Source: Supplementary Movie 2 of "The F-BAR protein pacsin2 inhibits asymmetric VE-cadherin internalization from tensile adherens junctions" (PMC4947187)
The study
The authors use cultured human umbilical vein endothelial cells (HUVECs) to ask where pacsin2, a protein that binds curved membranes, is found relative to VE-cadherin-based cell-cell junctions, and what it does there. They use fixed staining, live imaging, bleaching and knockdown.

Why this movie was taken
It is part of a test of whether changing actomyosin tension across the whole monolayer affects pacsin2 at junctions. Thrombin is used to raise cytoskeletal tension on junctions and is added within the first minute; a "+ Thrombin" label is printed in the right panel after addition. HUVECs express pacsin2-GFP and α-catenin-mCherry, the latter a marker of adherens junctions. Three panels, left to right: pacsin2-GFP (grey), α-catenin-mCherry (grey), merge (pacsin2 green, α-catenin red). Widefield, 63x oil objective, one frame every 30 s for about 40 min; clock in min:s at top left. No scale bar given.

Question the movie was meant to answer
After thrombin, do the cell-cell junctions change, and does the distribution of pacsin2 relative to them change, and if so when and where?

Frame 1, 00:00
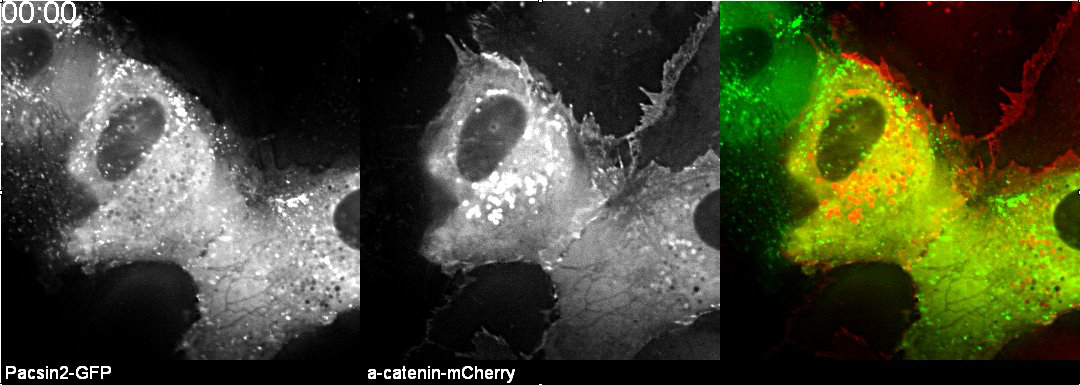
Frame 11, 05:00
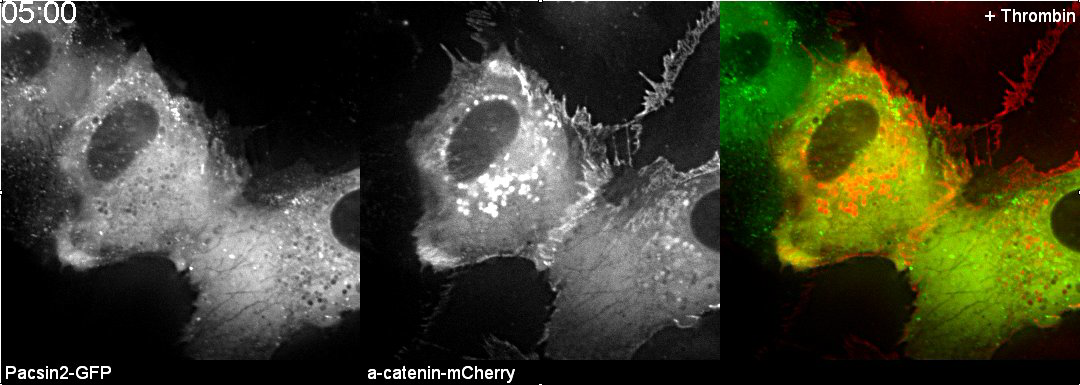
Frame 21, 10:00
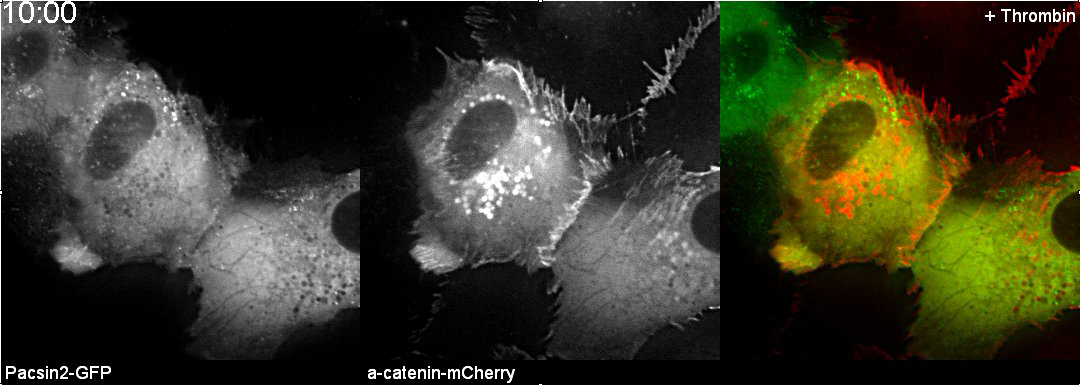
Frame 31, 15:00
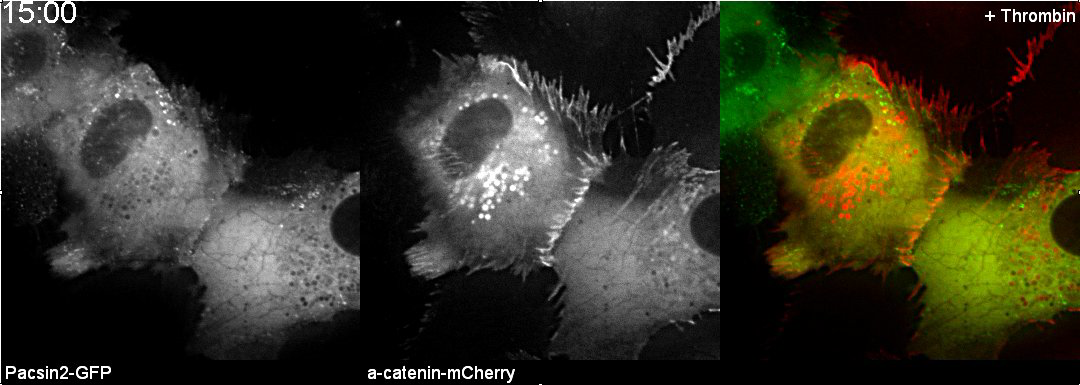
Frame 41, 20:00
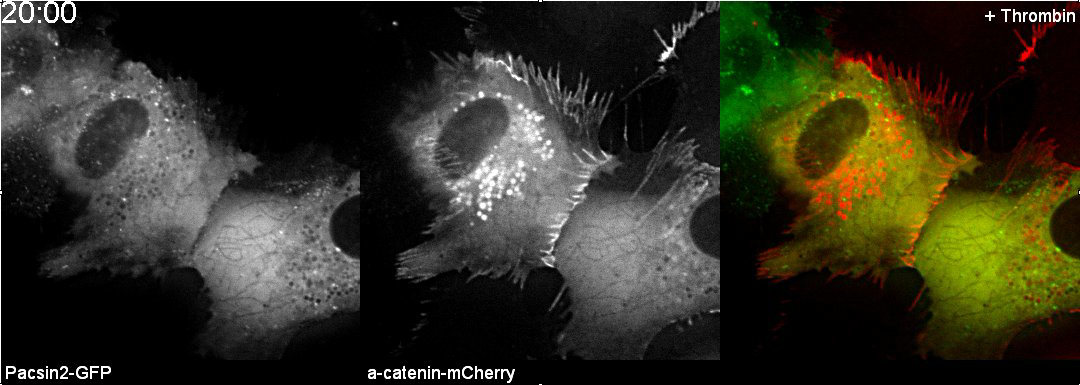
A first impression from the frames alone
Pacsin2 leaves punctate membranes within minutes of thrombin, before any gap opens. Close-ups at 00:00 and 01:00 show many bright pacsin2 puncta in the left cell and along both sides of the shared border. By 03:00 most are gone and the cytosol looks smooth; few remain at 04:30-06:30. The background asks whether pacsin2 moves to junctions, but the earliest change looks like a cell-wide release from membrane. Thrombin activates PKC through Gq, and other work reports that PKC phosphorylation of pacsin2 lowers its membrane binding at caveolae, as can membrane stretch. My guess is that signalling or tension unloads pacsin2 from caveolae or endocytic tubules. This would also raise the cytosolic background that hides any junctional pool. The brief blur at 01:30-02:00 is a confounder, but the puncta stay sparse after focus returns.

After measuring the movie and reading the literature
Pacsin2 spots thin out after thrombin
In the single thrombin movie, bright pacsin2 spots away from junctions fall by about 40% within five to seven minutes, clearly in two of three cells, but a focus change begins at the same time and there is no mock-addition control, so thrombin cannot be named as the cause.

Limits first: there is one thrombin movie, no vehicle addition, no z-refocus and no caveolin or PKC readout. The tests that would name a cause cannot be run.

Much of the visible off-junction pacsin2 here is in small bright spots. The first reader saw them vanish across the cells within minutes of thrombin and read it as release from membrane. Spots do become fewer: field density falls 40% between the first three frames and 05:30-07:30. The fall is clear in 2 of 3 cells and 4 of 7 regions; two regions of the left cell lose none. At about 03:00 only some 10% are gone, so 'most gone by 03:00' and 'cell-wide' do not hold. Junction combing is already visible at 01:30-02:00, so the loss precedes large gaps but not junction change.

Optics explain some of it. At frame 4, just after the label appears, focus changes, and spots over the nucleus go together. Blurring frame 3 by one pixel alone reproduces the field's high-contrast spot density at frame 14, and nearly the neighbour's count. It does not reproduce the two regions that keep their spots. In the right-cell body, where dark tubules give an internal sharpness reference, spots are about half what matched blur predicts at three frames (5, 4, 4 against roughly 10, 8, 9). These are small numbers, and tubules may lie at another height. Bleaching leaves regional counts nearly unchanged but does lower the high-threshold density.

Three of three untreated movies and the R50D movie show no fall over the same minutes; the Y-27632 movie shows a weak one. As that drug lowers tension, a simple tension-up rule is not favoured, and handling remains open. An untreated movie also halves its spots, but after about 35 minutes.

The claim that released protein hides junctional pacsin2 is not supported: spots hold under 2% of GFP, and the small cytosolic rise appears in alpha-catenin too.

In the passages found, the paper reports only fewer pacsin2-positive junctions after thrombin and after Y-27632. Figure 2's single fields hint at fewer spots with both treatments; the supplement is silent. PKC-driven pacsin2 release is known from a review and a later paper that I opened; the primary paper I did not. What would be new is the thrombin trigger, which is unproven.

Commitment: partly real and partly optical, 55%; mainly optical, 35%; wholly real, 10%. A thrombin-specific PKC or tension mechanism: about 12% overall. TIRF with caveolin-1, mock addition and refocusing would decide.

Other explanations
1. Mainly optical (focus shift plus thickening or rounding), about 35%. For: timing at frame 4, joint loss over the nucleus, nuclear haze 105 to 134, blur simulation. Against: retained spots in two regions, no return through 20 min, right-body excess over matched blur.
2. Wholly real loss with negligible optics, about 10%.
Causes, if any loss is real (a separate question):
3. Thrombin-specific release by PKC or tension: overall about 12%. For: pacsin2 release by PKC-alpha is known from secondary sources. Against: no marker, not cell-wide, and a weak fall also with Y-27632, which lowers tension.
4. Handling or medium addition: overall about 20%. For: image jump; both drug movies fall while untreated ones do not. Against: the Y-27632 fall is small and transient by density.
5. Bleaching alone, under 5%: regional counts resist scaling, though it inflates the >0.5 count.
6. Sub-claim that release raises cytosolic haze: not supported. Spots hold under 2% of GFP, and the right-cell rise (123 to 131) is also seen in alpha-catenin (85 to 95).

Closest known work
Nearest opened: PMC7054752, review stating that PKC-alpha phosphorylation of pacsin2 S313 triggers its release from the plasma membrane and destabilises caveolae. Same: stimulus-driven pacsin2 release. Left as new: a thrombin trigger in HUVECs, minutes time course, off-junction pool, none proven.
PMC10252800 (opened): reports the same Senju 2015 result, with detachment and shear as triggers.
PMC9282494 (opened): PACSIN2 at caveolae in HeLa; no thrombin.
PMC8110786 (opened): endothelial junctional PACSIN2; no match for thrombin, phosphorylation or caveolae.
PMC9700719, PMC5552771 (abstracts only): pacsin2 on low-curved caveolae; caveola flattening under tension.
Senju 2015 primary paper: not opened.

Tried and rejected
- Spot persistence from frame to frame: 0.5-0.7 throughout, no distinct release pulse. Frame 1 to 2 matching was at chance despite shift correction, so it is not used.
- Coarse versus fine contrast at frame-3 sites: both fall, but spots also move away, so this does not separate loss from defocus.
- Cytosol rise as sign of release: shared by alpha-catenin.
- Distal alpha-catenin border as focus gauge: also rises as the junction condenses.
- Whole-frame spot count at fixed brightness (589 to 447, frame 1 to 14): not bleach-corrected, not used.
- Counting Fig. 2 spots: figure not available to the scripts.
- Frames 61 and 80: cells leave the fixed regions; counts there rise.

